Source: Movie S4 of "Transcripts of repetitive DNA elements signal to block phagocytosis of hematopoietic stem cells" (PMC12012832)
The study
The authors film living zebrafish embryos to study contacts between macrophages and hematopoietic stem and progenitor cells (HSPCs). In such a contact a macrophage may engulf the whole HSPC, or take a small portion of its material without killing it. The authors test which signals on or in the HSPCs affect these contacts.

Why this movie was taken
It shows the caudal hematopoietic tissue (CHT) of an embryo injected at the one-cell stage with a morpholino against Tlr3, a sensor of double-stranded RNA. Companion movies show a standard-morpholino control and an embryo treated with a Tlr3 inhibitor. Red: Runx1 (runx1+23:mCherry, HSPCs). Blue: Mpeg (mpeg1 reporter, macrophages). The caption does not explain the white spots. Embryos in these experiments were 3 days post-fertilization, mounted in agarose with anaesthetic. Single panel, 11 frames; the printed clock runs from 0 to about 7 min 40 s, so about 46 s per frame. Scale bar 100 µm.

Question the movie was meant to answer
How do macrophages and HSPCs in the CHT behave towards each other when Tlr3 is knocked down, and what happens to the HSPCs that are contacted?

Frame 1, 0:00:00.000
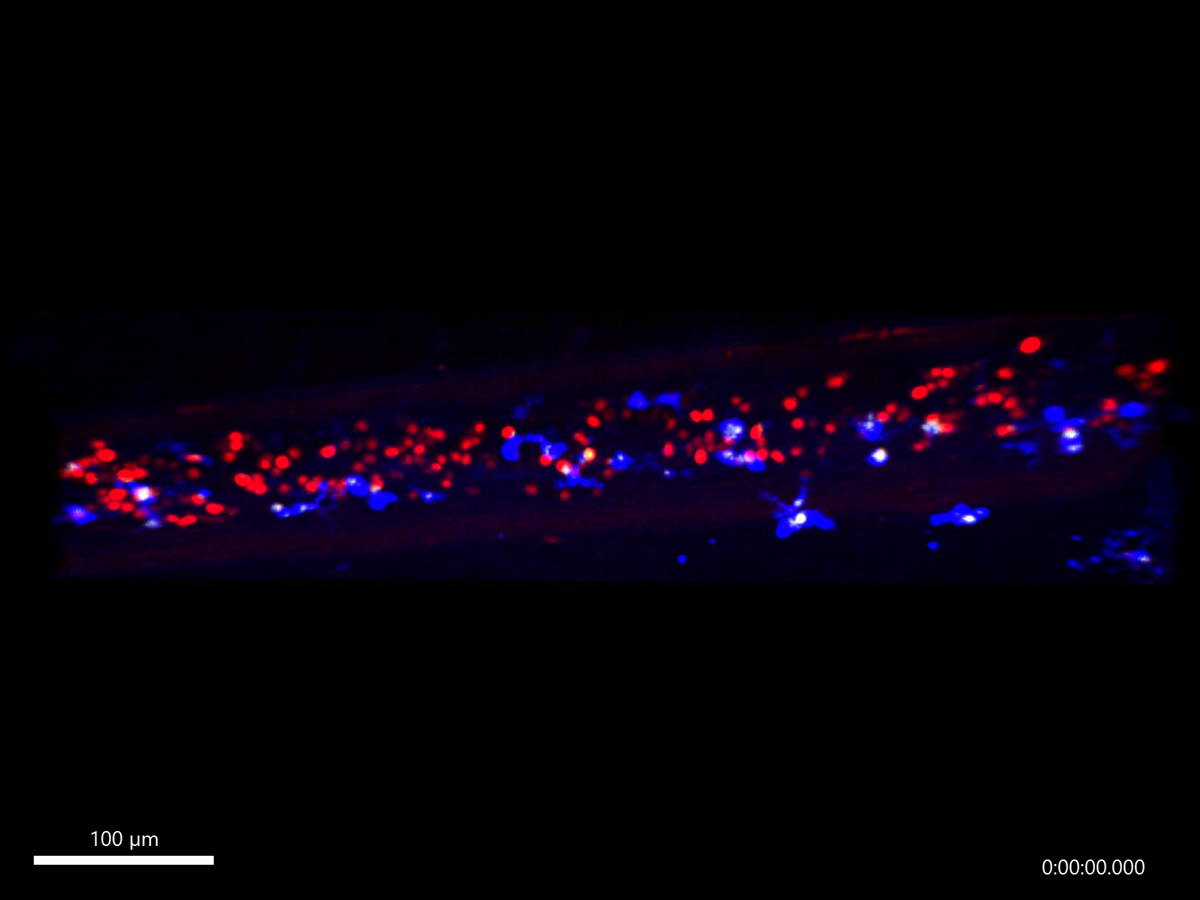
The caudal hematopoietic tissue is the embryo's temporary blood stem cell niche, a venous plexus in the ventral tail where HSPCs lodge and divide before they colonize the kidney and thymus. Resident macrophages inspect them there. Earlier zebrafish work showed that surface calreticulin on HSPCs prompts these contacts, which end in prolonged contact, in engulfment, or in "grooming", where the macrophage takes a small portion and the HSPC survives, often to divide (PMC9524573). Tlr3 senses double-stranded RNA, so it could link RNA stress inside HSPCs to such an "eat me" display. Knockdown tests this, although the morpholino acts in the whole embryo, macrophages included.

The niche is well populated at the start: about 130 round Runx1 cells, singly and in clusters, line the plexus, so Tlr3 loss has not emptied it. Mpeg macrophages are fewer and scattered. About a fifth of the HSPCs have Mpeg signal at or just beyond their edge, close to the 20–30% engaged in unperturbed embryos (PMC9524573), though cells stacked in depth inflate this. Rounded and branched macrophages also sit ventral to the plexus, probably in the fin fold.

Many macrophages contain white spots, including ventral ones far from any HSPC. These are a third signal: Runx1 and Mpeg overlapping would not look white, and the ventral spots carry no Runx1 signal of their own. Recent HSPC cargo is therefore unlikely there; autofluorescent phagosomes or an unnamed reporter or dye fit better. A single frame cannot separate touching from uptake.

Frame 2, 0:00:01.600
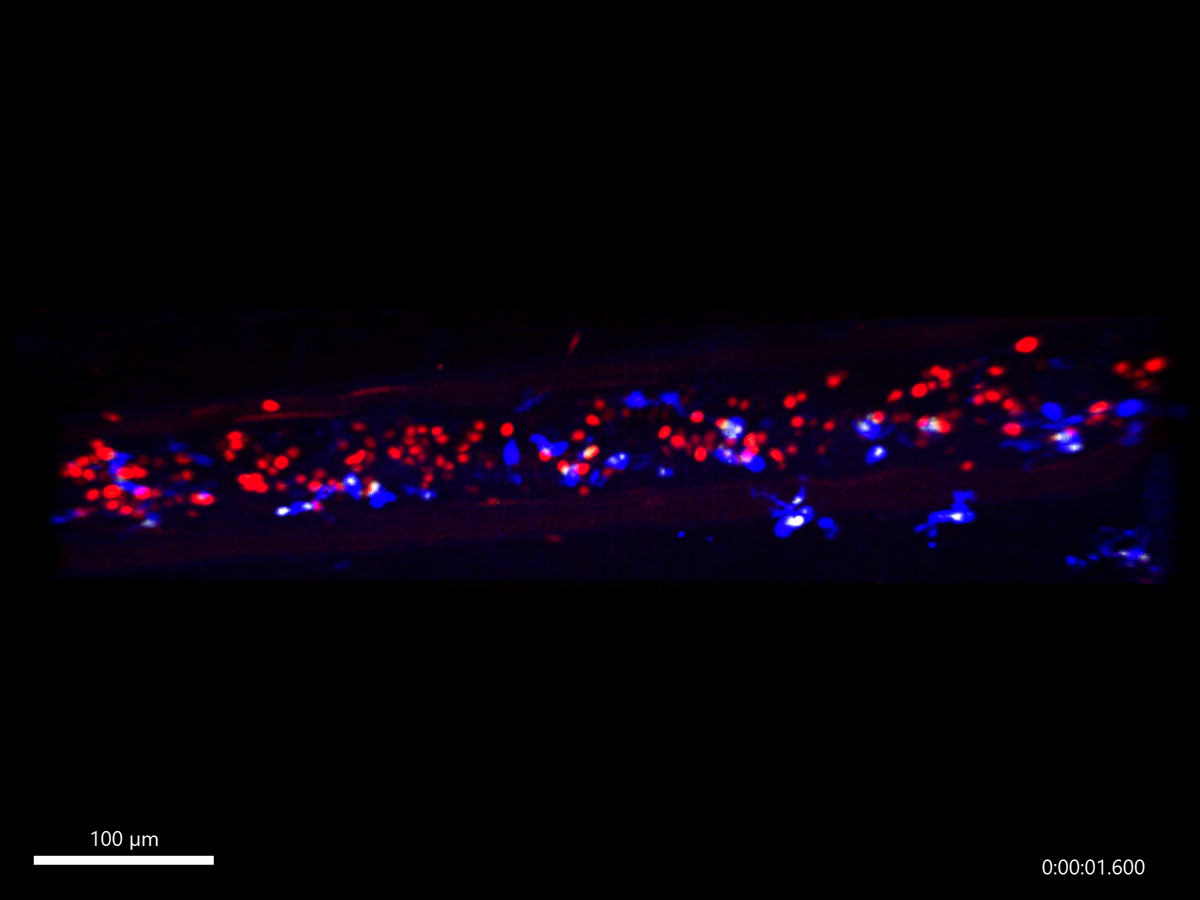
Macrophages are actively probing the niche while most HSPCs stay lodged, so Tlr3 knockdown has not stopped macrophage movement or contact-making. The printed 1.6 s is too short for shape changes this large, so I would not calculate speeds from it. In the crowded HSPC cluster at one end of the plexus, an Mpeg macrophage now threads a long body between several Runx1 cells, probably by actin-driven protrusion, touching more than one of them. Runx1 and Mpeg overlap where a bright white spot sat before; this could be a held HSPC, ingested material or cells stacked in depth. Nearby, a macrophage stays beside the same HSPC but changes shape, and that HSPC remains round and bright, with no sign of engulfment.

The ventral macrophages also remodel their arms, so motility does not require HSPC contact. Dorsal to the plexus, a new Runx1 cell and streaks probably reflect HSPCs carried in blood flow. Several HSPCs in the crowded end have also shifted or disappeared, which need not mean they were eaten.

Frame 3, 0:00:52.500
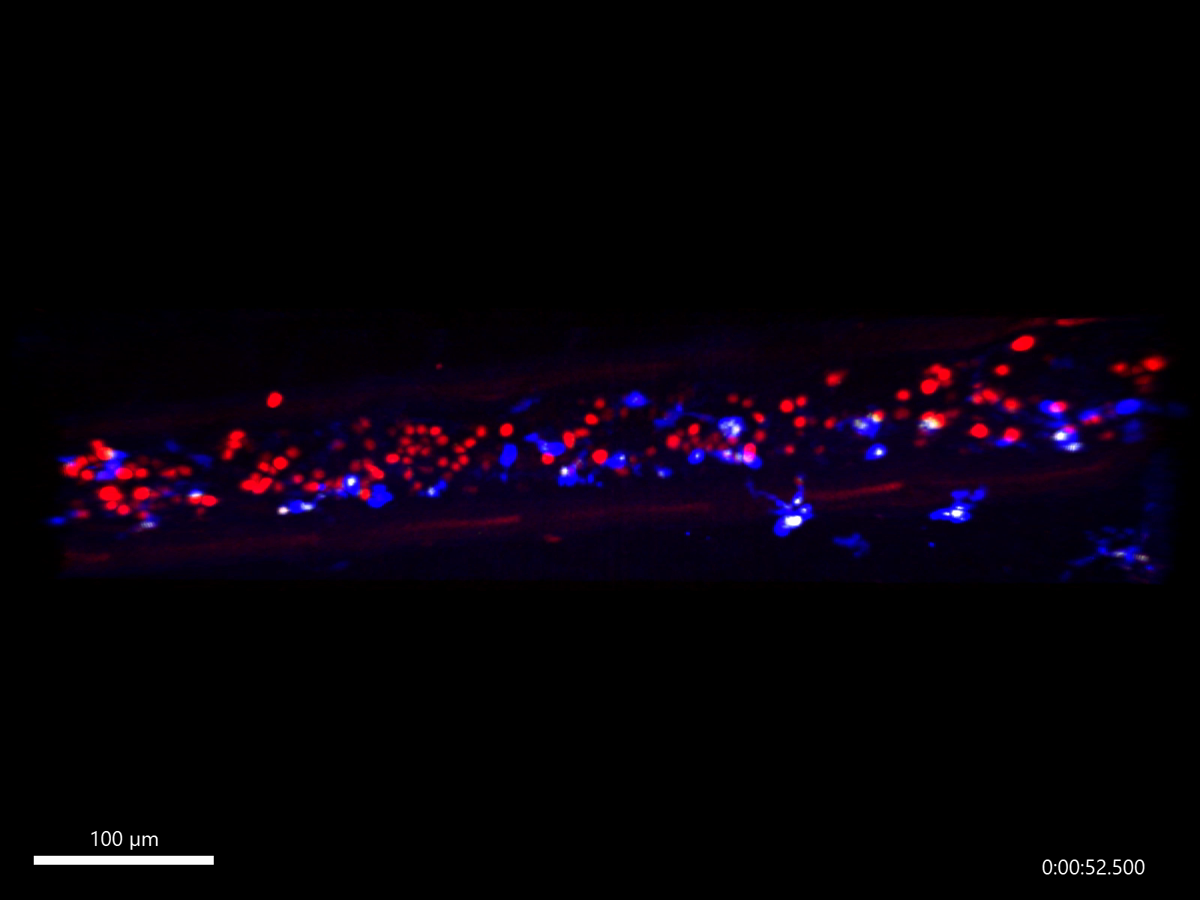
The macrophages keep holding or meeting HSPCs, and no contacted HSPC is clearly swallowed in these 51 s. The Mpeg macrophage followed earlier still abuts its Runx1 partner. The partner now overlaps the macrophage's pale spots more, which could be closer wrapping or a small uptake, but also stacking in depth. Two Runx1 cells beside another white spot stay bright and sit closer together. Toward one end of the plexus, a rounded macrophage that had no Runx1 overlap now has it along one edge, so a contact may just have begun. In the crowded end, an overlapping Runx1 cell now appears free of Mpeg, so overlap alone should not be read as engulfment.

Long Runx1 streaks ventral to the plexus are probably cells smeared by fast venous flow. Isolated Runx1 cells dorsal to the plexus persist, so I would revise "carried in flow" to lodged or slow-moving for those. One ventral macrophage has retracted a long arm, while a neighbour has moved and spread.

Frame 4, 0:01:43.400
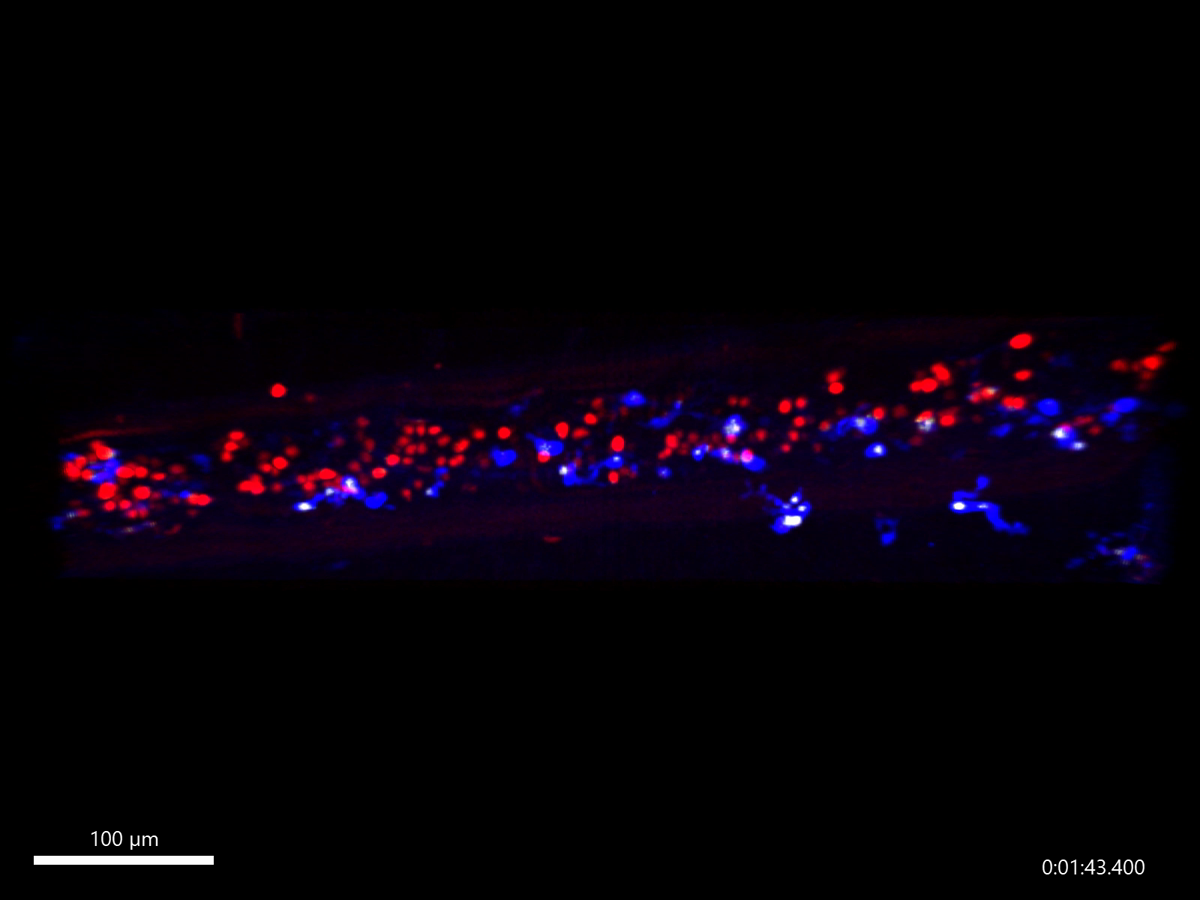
The macrophages are releasing or passing HSPCs as well as holding them. The long-followed Runx1 partner is again a bright, round cell at the macrophage's edge, distinct from its pale spots, which weakens the closer-wrapping reading and makes engulfment unlikely so far; loss of a small portion would not show at this resolution. I would also revise the contact that "may just have begun": that rounded macrophage now carries no Runx1 signal, so it was a brief touch or overlap in depth.

Nearby, two bright HSPCs, one overlapping Mpeg, are gone from their places. No newly Runx1-filled macrophage is evident there, so detachment or displacement is more likely than swallowing, though 51 s gaps hide their paths. A pale spot now overlies another Runx1 cell without a clear Mpeg body, so such spots cannot be counted as uptake.

Ventrally, a compact macrophage has stretched out a roughly 25 µm arm, probably actin-driven, and its white spots have rearranged with the cell, as internal cargo would.

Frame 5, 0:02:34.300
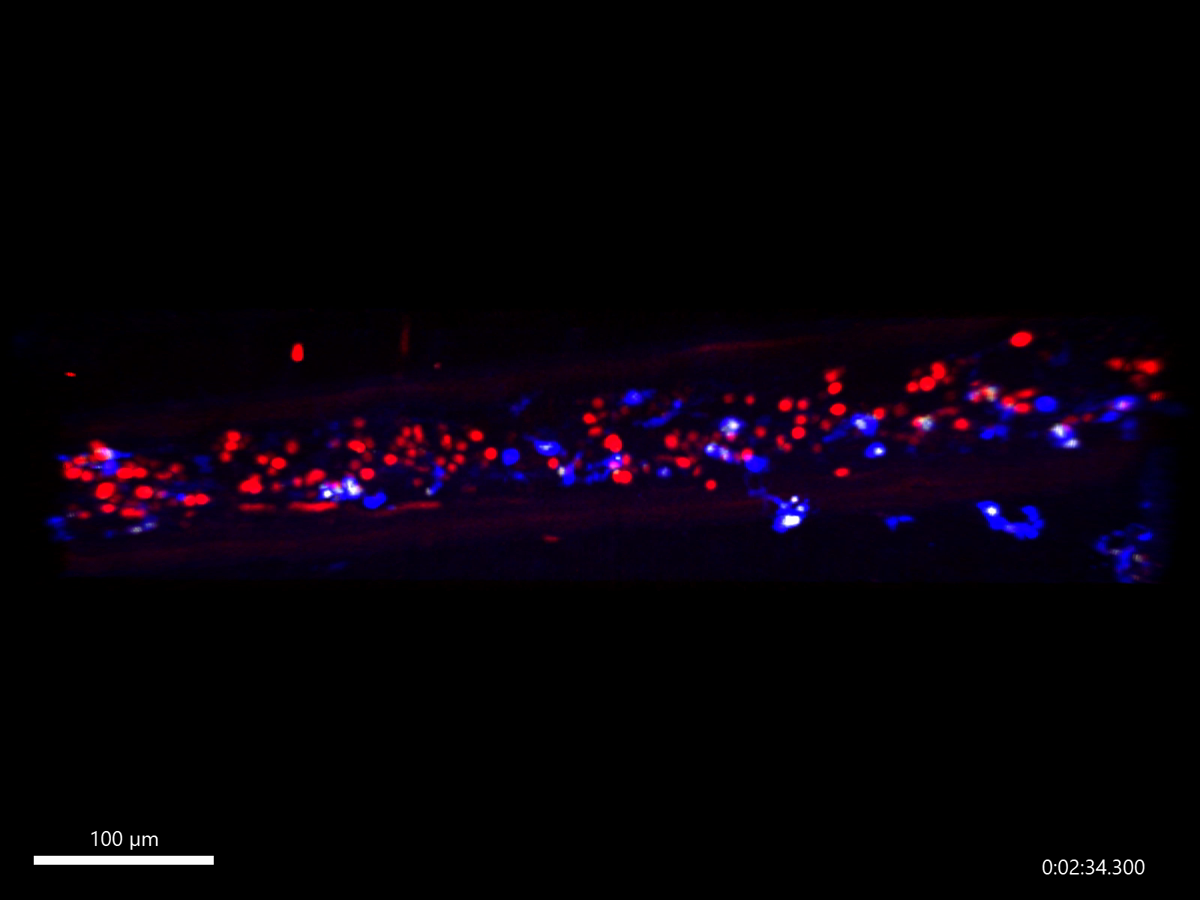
The macrophages keep sampling HSPCs without a clear engulfment, while blood flow reshuffles other HSPCs. At one macrophage's edge, a bright Runx1 cell has stayed in place and kept its shape, as expected for a prolonged, non-lethal contact. Beside another pale spot, one of two neighbouring Runx1 cells has moved several micrometres away, still bright. A rounded macrophage at the end of the plexus now has a small Runx1 patch within its outline. It is too small for a whole HSPC, so it could be a fragment taken up or a cell partly overlapping in depth; it needs to persist to count.

New Runx1 streaks along the ventral plexus probably mark HSPCs passing in the caudal vein. One isolated dorsal Runx1 cell has gone and another appears nearby, so "lodged or slow-moving" does not hold for all of them.

Ventrally, the large branched macrophage has shortened and curled, retracting its distal arm. Its main white spot stays inside it, supporting internal cargo.

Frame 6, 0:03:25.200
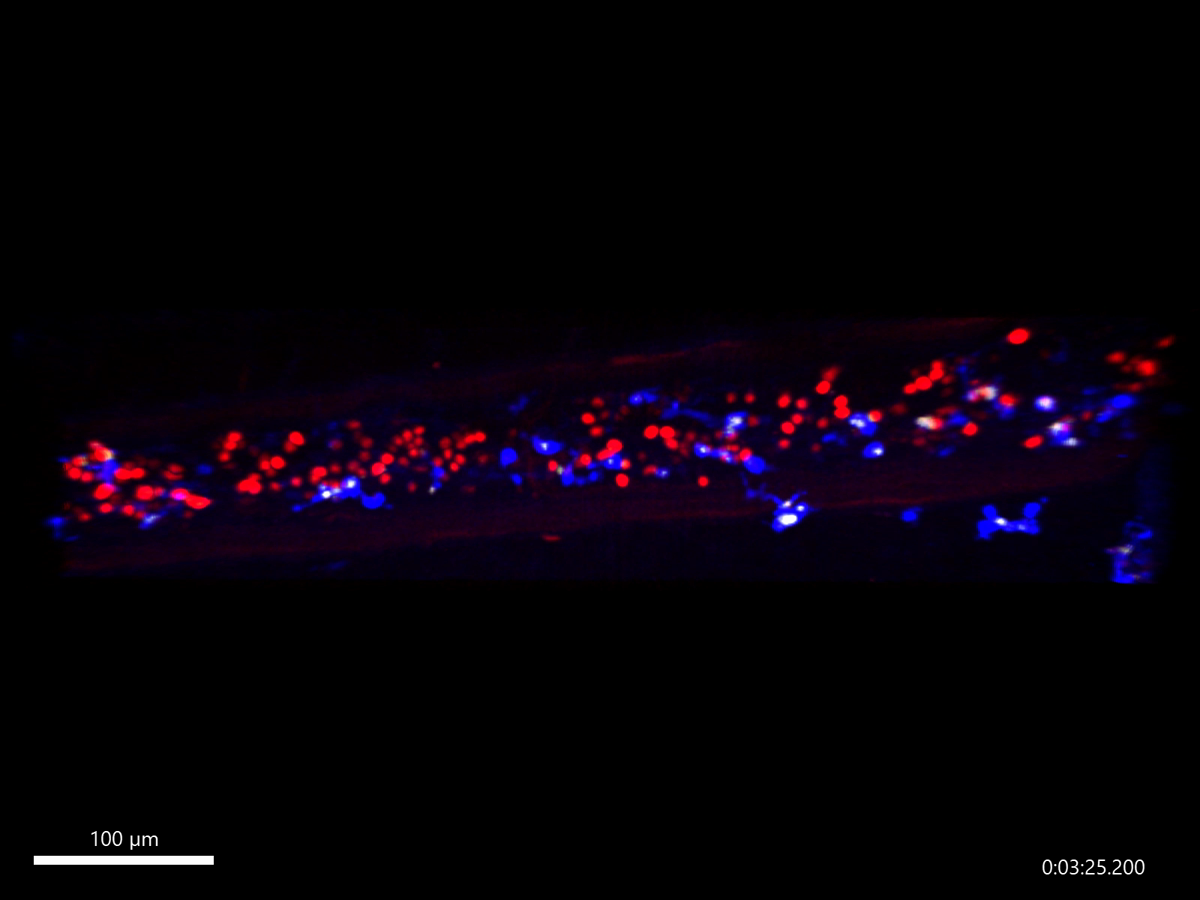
The macrophages keep contacts going while the partners shift around each other, and one releases an HSPC it seemed to cover. Between two Mpeg bodies in mid-plexus, an HSPC whose whole outline carried strong Mpeg signal until 1:43 has since lost about half of that overlap, as the macrophage on its ventral side rounds up beside it. The HSPC is still round and bright, so this was a reversible wrap or cells sliding past in depth, with no loss of the whole cell. Elsewhere, one bright HSPC remains at a macrophage's edge, another and its pale spot stay paired but have swapped sides, and a third has moved about 5 µm and now lies beside Mpeg signal.

The small Runx1 patch in the rounded macrophage at the end of the plexus is gone, which weakens the fragment-uptake reading. Nearby, a rounded macrophage that lacked a pale spot now has one. Uptake is possible, but cargo rotating into view, or another cell passing over it, would look the same.

The bright ventral plexus streaks have vanished, as expected for HSPCs in transit. In the ventral tissue, the curled macrophage has opened into several arms, with its white spot now near the cell's middle, again like internal cargo.

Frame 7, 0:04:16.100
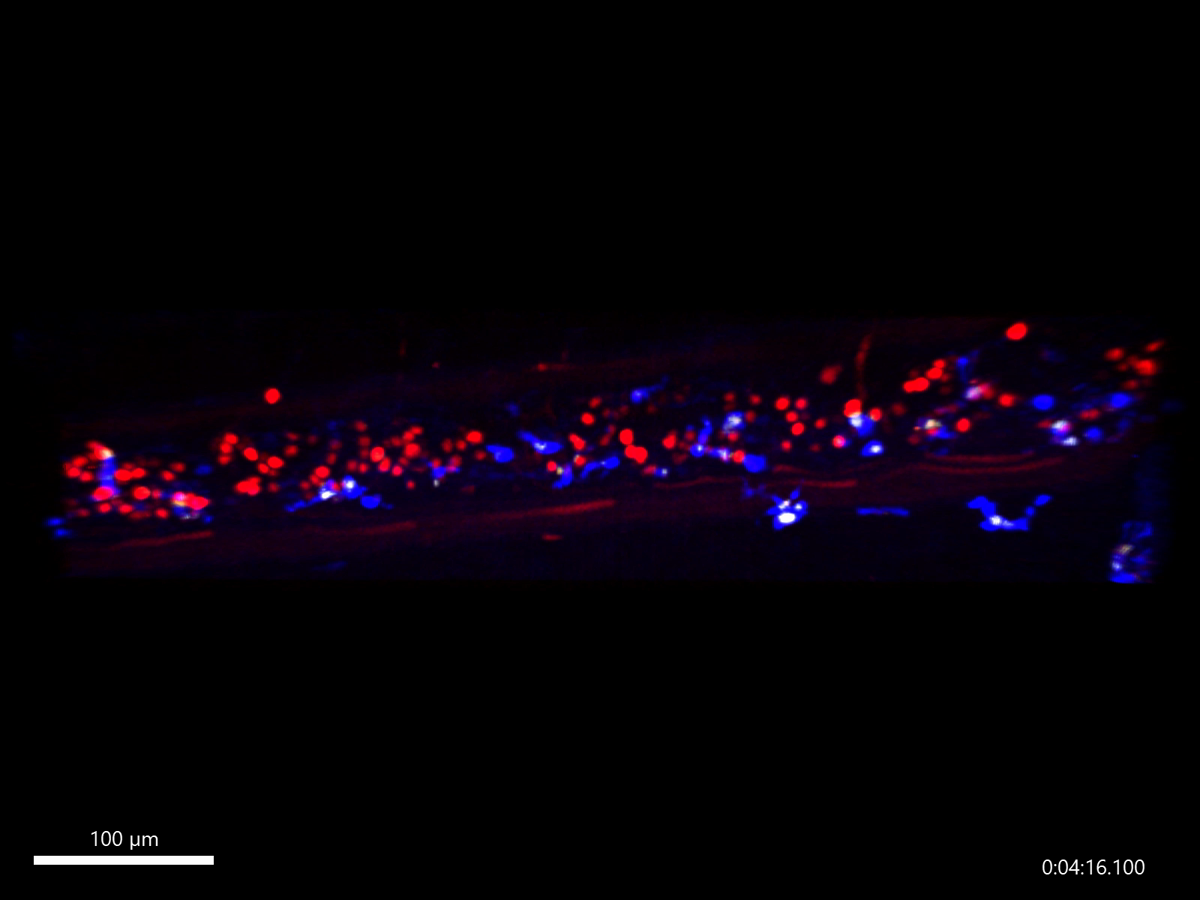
The macrophages are making and breaking HSPC contacts within this 51 s interval. In the plexus, a bright Runx1 cell now sits against an Mpeg macrophage that had two HSPCs a few micrometres away, with overlap only at its rim. A faint Runx1 streak runs down toward it from the dorsal side, so this HSPC may have arrived through an intersegmental vessel; a displaced neighbour is equally plausible.

Nearby, a small Mpeg patch now coincides with a round Runx1 cell that has a paler centre. Engulfment is possible, but a cell stacked in depth looks the same, so persistence must decide. Persistence already speaks against the other candidate: the rounded macrophage that gained a pale spot has lost it again, along with any Runx1, so a cell passing over it fits better than lasting cargo.

Another macrophage has lost its bright Runx1 neighbours and stretched along the plexus, while HSPCs regroup close by, favouring release over uptake. One HSPC remains wedged between two Mpeg bodies, still bright, and its overlap with Mpeg keeps shrinking. Returning ventral Runx1 streaks again suggest HSPCs in venous flow. Ventrally, a rounded macrophage has thinned into a strip about 27 µm long, showing fast shape change without HSPC contact.

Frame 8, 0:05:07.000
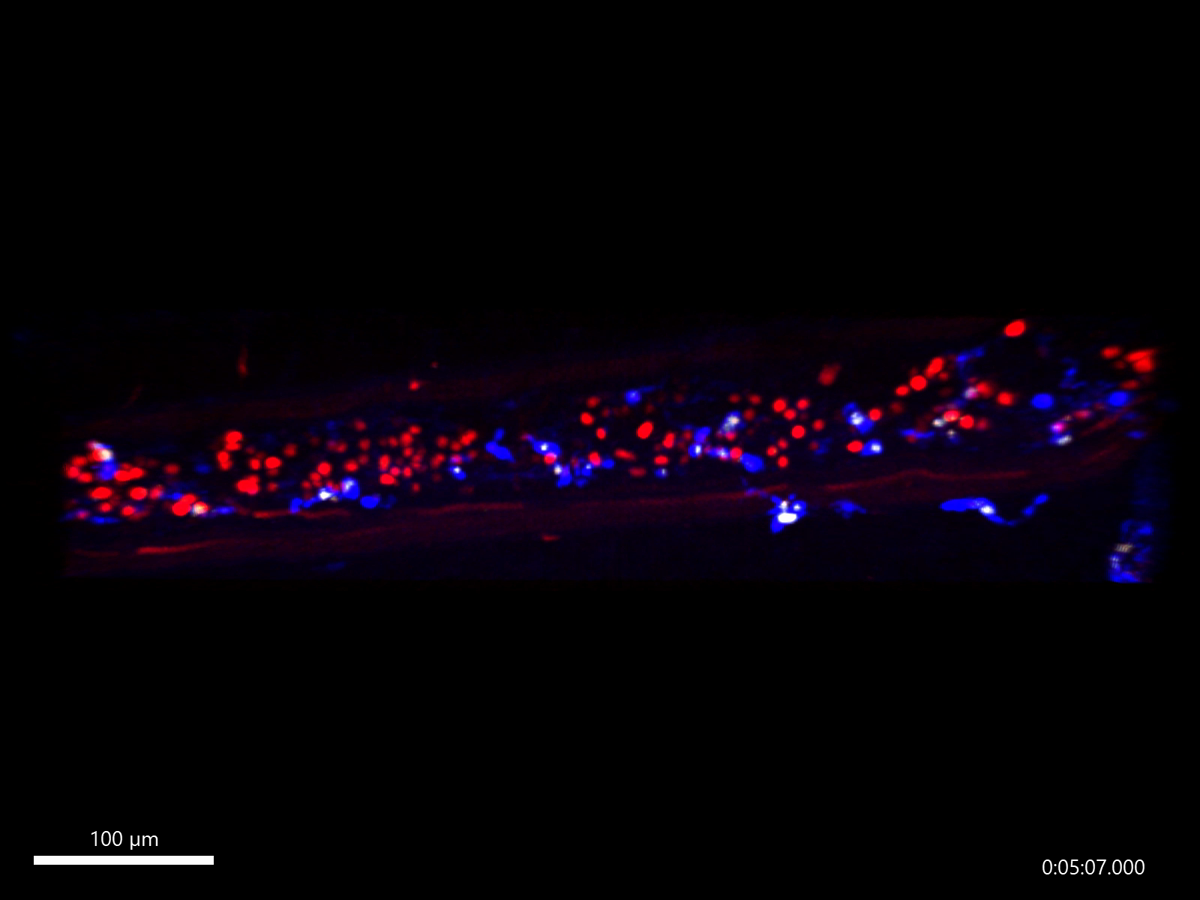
The macrophages are again letting HSPCs go while keeping a few longer contacts. In the plexus, the Mpeg macrophage that had gained a bright Runx1 partner has lost it without filling with Runx1, so that touch was probably brief; its other partner, at its edge since the start, is still there. Just ventral, the Runx1 cell with a paler centre is no longer seen as such; a uniformly bright HSPC now sits beside a neighbouring macrophage. Whether it is the same cell or the released partner, the engulfment reading did not persist. The HSPC wedged between two Mpeg bodies is still bright.

In the crowded end, a macrophage has withdrawn its long body to a compact shape, and bright HSPCs remain around it. At the opposite end, one of a macrophage's two white spots has faded, which exposes a Runx1 patch overlapping Mpeg. That patch already lay against the spot in earlier frames, so nothing new need have been taken up.

Ventrally, the strip-like macrophage has shortened and moved about 20 µm, while the branched one has become elongated, its white spot still inside.

